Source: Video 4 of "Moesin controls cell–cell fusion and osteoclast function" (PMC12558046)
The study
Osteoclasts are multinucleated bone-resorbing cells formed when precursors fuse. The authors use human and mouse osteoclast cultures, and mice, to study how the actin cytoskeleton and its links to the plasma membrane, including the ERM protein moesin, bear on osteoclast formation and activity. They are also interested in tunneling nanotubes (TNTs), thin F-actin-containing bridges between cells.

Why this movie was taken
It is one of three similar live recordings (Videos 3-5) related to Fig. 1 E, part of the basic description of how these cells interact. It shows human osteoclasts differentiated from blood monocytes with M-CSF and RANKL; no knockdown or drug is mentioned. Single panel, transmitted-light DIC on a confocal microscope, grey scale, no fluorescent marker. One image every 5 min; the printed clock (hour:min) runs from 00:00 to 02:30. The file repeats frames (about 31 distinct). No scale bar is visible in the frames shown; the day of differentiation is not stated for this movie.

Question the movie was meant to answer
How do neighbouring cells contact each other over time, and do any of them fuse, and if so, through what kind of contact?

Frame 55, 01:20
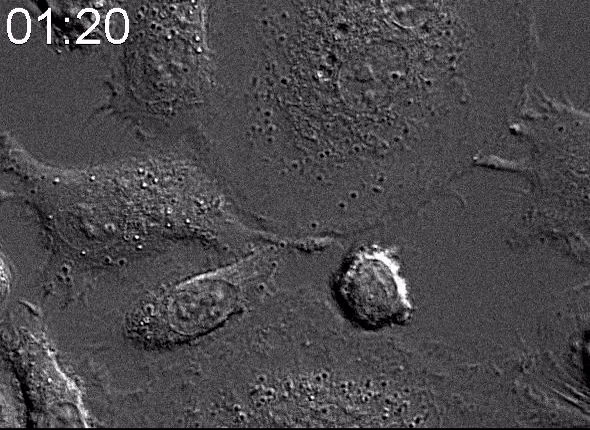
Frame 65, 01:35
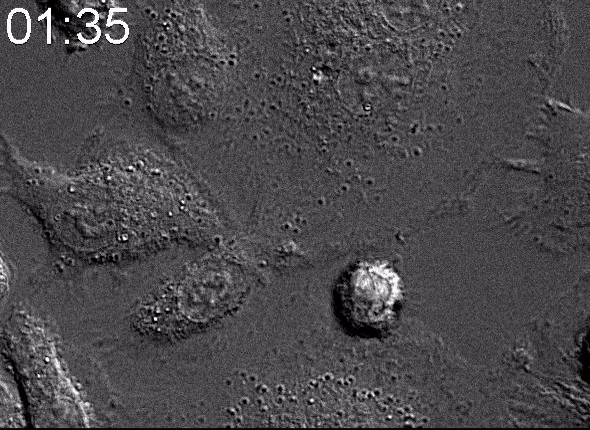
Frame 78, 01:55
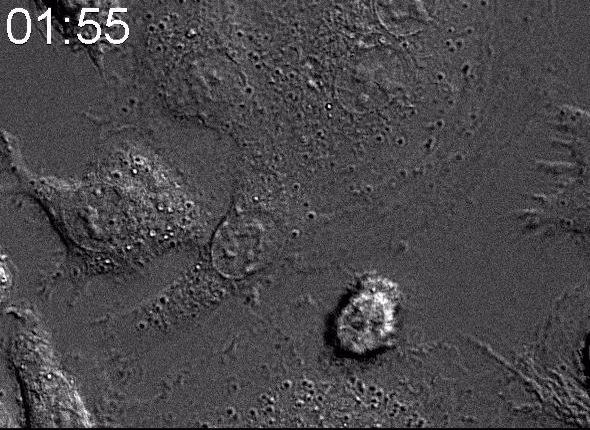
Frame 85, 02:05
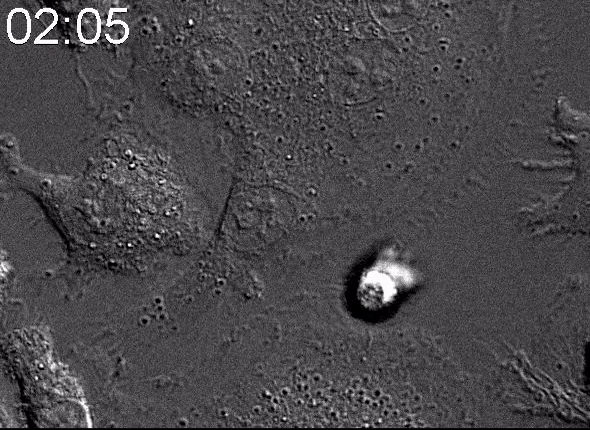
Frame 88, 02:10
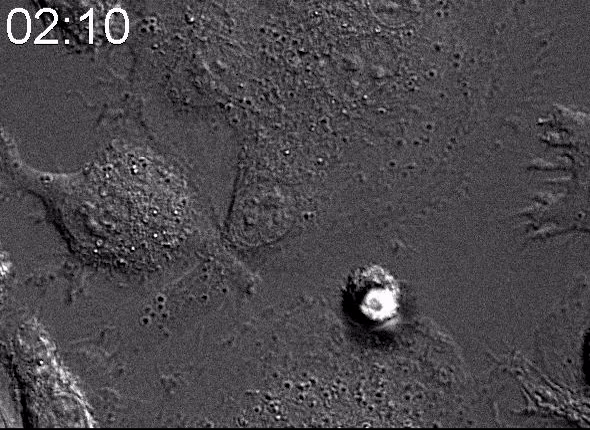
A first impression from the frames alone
One hub cell apparently fuses with two partners within about 20-25 min, despite very different contact histories. Seen: the upper-left cell lies beside the upper cell behind a granule-free border for about 85 min. The lower cell makes only intermittent contact at the junction. Both boundaries then become untraceable between 01:30 and 02:00. Inference: contact time does not set the moment of fusion. The hub cell may enter a short fusion-competent state, or the first fusion may prime the second by changing membrane tension, surface lipids or fusogen supply. With only two events, coincidence is a real alternative.

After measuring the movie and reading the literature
One osteoclast appears to absorb two neighbours
In one film a large human osteoclast appears to merge with a cell that had lain beside it for over an hour and, about 10 to 20 minutes later, with a second cell, while a third neighbour along the same edge does not merge; fast follow-on fusion is already described for osteoclasts, and this single pair of events cannot show a cause.

What cannot be settled comes first. Whether the close timing is more than chance needs many hub cells, and proof of cytoplasmic fusion needs a dye; this movie offers one hub cell, two events and DIC only. The one repeat test possible went against the idea: neither of the two other testable movies shows a quick second fusion (sampled frames).

The two mergers themselves look real. The upper-left cell lies against the hub behind a granule-free strip 40-48 px wide from 00:45 to 01:20. Between 01:20 and 01:30 the dividing line breaks; the strip falls to 28.5 px and then to 6.5 px by 02:00, and granules spread across it. A looser threshold gives a slower fall, so the exact onset rests on the line seen by eye. The lower cell keeps its outline until 01:30. At 01:35-01:40 the hub border opens into it, the gap falls from 86 to 9 px by 02:00, and its nucleus moves through the junction and stays inside the hub. That gap was also small early in the film, when other cell parts crossed the path, so the nucleus and lost outline are the stronger evidence. Onsets are about 10 min apart, filling about 20 min. Drift is at most 0.6 px and there is no splice.

Contact histories differ, but only partly measurably. The first partner waited more than 80 min; the second seems to reach the hub border properly around 01:25-01:30, judged by eye. A third neighbour, the middle-left cell, does not fuse in 150 min, and its noisy gap shows no lasting collapse. So contact time alone does not predict fusion among these three cells, and a permissive hub alone is not sufficient.

Two random events in 150 min fall within 10-20 min of each other 13-25% of the time. A pooled rate gives 6-8% for a follow-on within 15-20 min, but from four events in chosen clips. Neither decides between chance, late arrival and priming; cause and mechanism are untested.

The source paper uses Videos 3-5 to say that TNT-like contact and fusion follow within 90 min; Fig. 1 E shows another pair, and the double event is not discussed in the passages read. Here the first merger is along a broad border, and the cell with the most obvious protrusion does not fuse.

The nearest paper opened reports that founder RAW264.7 cells keep fusing and that secondary fusion is faster. What remains is one human example of a known behaviour, worth counting in many cells.

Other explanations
1. First fusion primes the second (tension, exposed lipid, fusogen supply). About 20%. For: the order, the short interval, and a review's report that secondary fusion is faster in RAW264.7 cells. Against: one pair of events. In V3 the fused cell stays next to two neighbours to 11:10 with no second fusion, and in V5 there is none from about 01:15 to 02:40 with a neighbour close by. Mechanism wholly untested.

2. Short hub-wide fusion-competent window. About 12%. For: two sites within about 10 min. Against: the middle-left cell on the same border does not fuse, unless that cell was not competent.

3. Overlap or sliding, not fusion, for one or both pairs. About 8%. For: no cytoplasmic dye, and a gap measure that is not specific. Against: outlines stay lost for the remaining 45-60 min, granules intermix, and the lower nucleus crosses the old border and stays inside. The upper-left nucleus was not tracked, so that pair is less secure.

4. Focus, drift or repeated-frame artefact. Below 1%: drift at most 0.6 px, and the middle-left border stays sharp.

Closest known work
Nearest: PMC7554939 (opened), a review reporting Levaot 2015: a founder subset (2.4%) of RAW264.7 cells fuses, newly binucleate cells go on fusing, and secondary fusion is faster than the first. Same: serial fusion by one cell with a quick second event. Differs: mouse line, population result. Left as new: one human example with two partners, one non-fusing neighbour and visible contact sites. Levaot 2015 itself was not read.

PMC12862956 (opened): restates founders and followers, and transient PS exposure; no timing per hub cell in the passages read.

PMC8005811 (opened): slow asynchronous gain of competence, then fusion in seconds to minutes; PS as a possible timing trigger.

PMC6221100 (opened): human osteoclast time-lapse sorted by nuclearity; no clustering in time found in the passages read.

PMC5550915 (opened): cites human fusions by broad contact 40%, phagocytic cup 45%, other 15%; contact type, not timing.

PMC12312182 (only the abstract was available): PS and annexin A5 weaken ERM-cortex attachment and promote fusion; possible mechanism, no serial timing.

PMC10978898 (opened) and PMC7589811 (opened): no second-fusion latency found in the passages read.

PMC3502206 could not be opened.

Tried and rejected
Drift and repeated frames as a cause: rejected.

Middle-left/hub border as a control: noisy, no lasting collapse.

Pooled-rate coincidence: four fusions in 980 min of film give a 6-8% chance of another within 15-20 min of a given event, and 22-28% for any of the four. The 6-8% figure leans against pure chance, but it rests on four events, clips chosen for fusion, and different cell numbers per field, so it is not used as a test.

V6 for clustering: too coarse and crowded.

